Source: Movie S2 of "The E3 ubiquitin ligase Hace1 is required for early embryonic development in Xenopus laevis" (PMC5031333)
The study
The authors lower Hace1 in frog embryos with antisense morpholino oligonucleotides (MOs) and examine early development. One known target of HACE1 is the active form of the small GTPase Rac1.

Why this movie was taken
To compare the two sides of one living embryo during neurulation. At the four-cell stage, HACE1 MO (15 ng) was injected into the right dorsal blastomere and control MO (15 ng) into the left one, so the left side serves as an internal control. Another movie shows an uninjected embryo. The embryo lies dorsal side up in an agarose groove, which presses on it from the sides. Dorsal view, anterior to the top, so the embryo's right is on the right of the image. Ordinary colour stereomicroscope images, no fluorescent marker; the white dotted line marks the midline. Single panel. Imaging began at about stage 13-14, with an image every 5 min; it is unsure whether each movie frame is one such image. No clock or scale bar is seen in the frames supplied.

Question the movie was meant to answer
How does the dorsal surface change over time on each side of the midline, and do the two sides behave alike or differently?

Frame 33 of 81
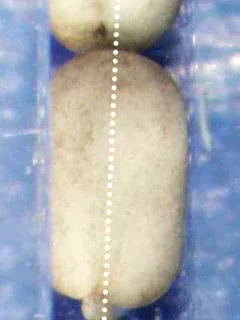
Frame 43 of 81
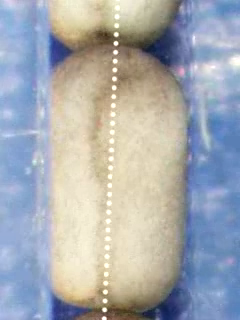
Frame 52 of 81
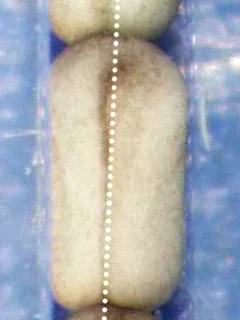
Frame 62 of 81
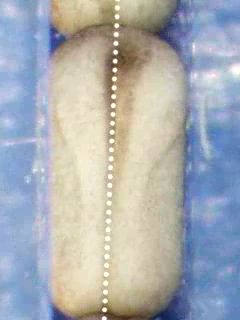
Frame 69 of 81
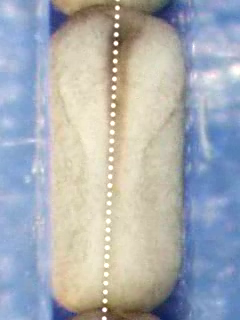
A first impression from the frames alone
Hace1-depleted side is late in anterior folding while posterior convergence is spared. Frames show a dark fold edge on the control-MO left by 39-43 with no right counterpart. The right gains a soft border only around 52-55 and a clear edge by 60-62. Behind mid-body both sides draw together alike throughout. Established knowledge: convergent extension dominates posteriorly, while apical constriction and fold movement act along the plate. Inference: losing Hace1 may delay a folding step more than intercalation, or the injected descendants may lie mainly anteriorly. A delay that later recovers differs from a failed closure and suggests a timing role or a fading knockdown.

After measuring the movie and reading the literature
Hace1-depleted side folds late toward the head
In this one frog embryo the head part of the Hace1-depleted right side moves to the midline about 11 frames (roughly an hour) after the control left side and then catches up; the paper already reports this delay, and the movie cannot show that the rear half is specifically spared.

Tests that the regional claim needs could not be run: swapped-side and control/control embryos, a lineage tracer, and cell-level views of constriction or intercalation. The one available test of an equal posterior, tissue tracking, came out against the wording. What follows concerns 1 of 1 HACE1-MO movie.

As the neural plate rolls up, folds on the two sides should reach the midline together. At head level here they do not. The control-MO left fold is a dark border from about frame 29-33 and nears the midline at 45-50. On the Hace1-depleted right no steady border is found until about 57-61, yet by 73 the two lie at similar distances. The kymograph is a lopsided V; the uninjected one is nearly symmetric.

Following surface texture shrinks the lag. Anterior right tissue reaches half of its medial travel 11 frames after the left (range 9-12), against -1.5 in the uninjected embryo. Shrinkage between marker pairs also gives 11 (13 of 15 settings positive), but the uninjected embryo then gives +4. At about 5 min per frame, inferred from Fig. 4b, the lag is near an hour. The border's 28-frame lag overstates it, partly because an early pigment patch marks the left.

Posterior sides end alike but do not travel alike: by frame 21 the right has moved 19 px and the left none, and the flow method works on both sides. Relative to the midline the difference is small and changes sign with midline placement, and the uninjected embryo shows a similar posterior lead by marker pairs. Posture or normal asymmetry may explain it; neither sparing nor acceleration can be credited to the MO.

The interpretation is partly supported. A recovering anterior delay is seen; its cause is not. The paper reports delayed closure, with a raised average in 20 embryos, though individual points overlap the controls. Fig. 4c draws the widest gap at head level, without comment in the passages read. Reduced explant extension pulls against spared intercalation, and sox2 is reduced on the MO side. The Rac1-V12 embryo has a farther-out anterior right edge, as the paper says, but its timing lag is at least as large in the trunk, so head-only timing does not repeat.

Anterior failure with intact convergence is known for Shroom3 in Xenopus. A Hace1 version would be a new case of that kind; I give it 0.1. The robust part is already published.

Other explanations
1) General right-side delay, seen mainly anteriorly because the plate is wide there. For: Fig. 4c draws the largest gap at head level; HACE1 MO reduces Keller-explant extension (Fig. 3), against spared convergence. Against: raw posterior right motion leads. About 0.35.
2) Posture or midline placement (roll, turning in the groove). For: opposite raw lags front and back; midline tissue drifts; posterior relative values flip with an 8 px shift; the uninjected embryo also shows a posterior lead by marker pairs. Against for the head: medians stay positive (6-16) under subtraction, marker pairs and line shifts. Posterior lead 0.6; anterior lag 0.12.
3) Pigment contrast. For: an early dark patch marks the left; edges lag about 28 frames, motion about 11. Against as sole cause: motion itself lags. Exaggerates the visual impression: 0.85.
4) Individual asymmetry unrelated to MO. For: n=1; control marker-pair lag +4. Against: paper's group data. About 0.15.
5) MO descendants mainly anterior (animal-region injection): no tracer, untestable, about 0.3.
6) Reduced neural specification: sox2 reduced moderately or slightly on the MO side; untested here.
7) Fading knockdown as the cause of recovery: untestable; ordinary delayed closure suffices.

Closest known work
PMC5031333 (opened): nearest; same movie, same delay. Left over: the lag in frames, recovery to near symmetry, and an untested regional pattern.
PMC9340557 (opened, passages): posterior convergent extension first, then plate-wide apical constriction; Shroom3 morphants keep the first phase and fail only anteriorly. Same head-versus-trunk dissociation; different gene, and failure rather than recovering delay.
PMC9010020 (opened, passages): mosaic shroom3 loss in one dorsal blastomere gives gross anterior failure with distinct posterior phenotype. Same logic, different gene.
PMC3839891 (abstract only): Lulu loss impairs apical constriction at hinges.
Searches found no other Hace1 neurulation paper in frog or fish.

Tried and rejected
Embryo outline failed in the main movie after about frame 46 when neighbours touch; replaced by rows following tissue drift. Right edge positions before frame 57 were not used because the gradient search jumps. Textureless bright left posterior as an explanation of stillness was rejected by synthetic recovery. Marker pairs were run to avoid midline subtraction; they support the anterior lag but are noisy, with wide ranges and some failed control markers. A check only listed folders; a check's cut-off control output was repeated in a check.

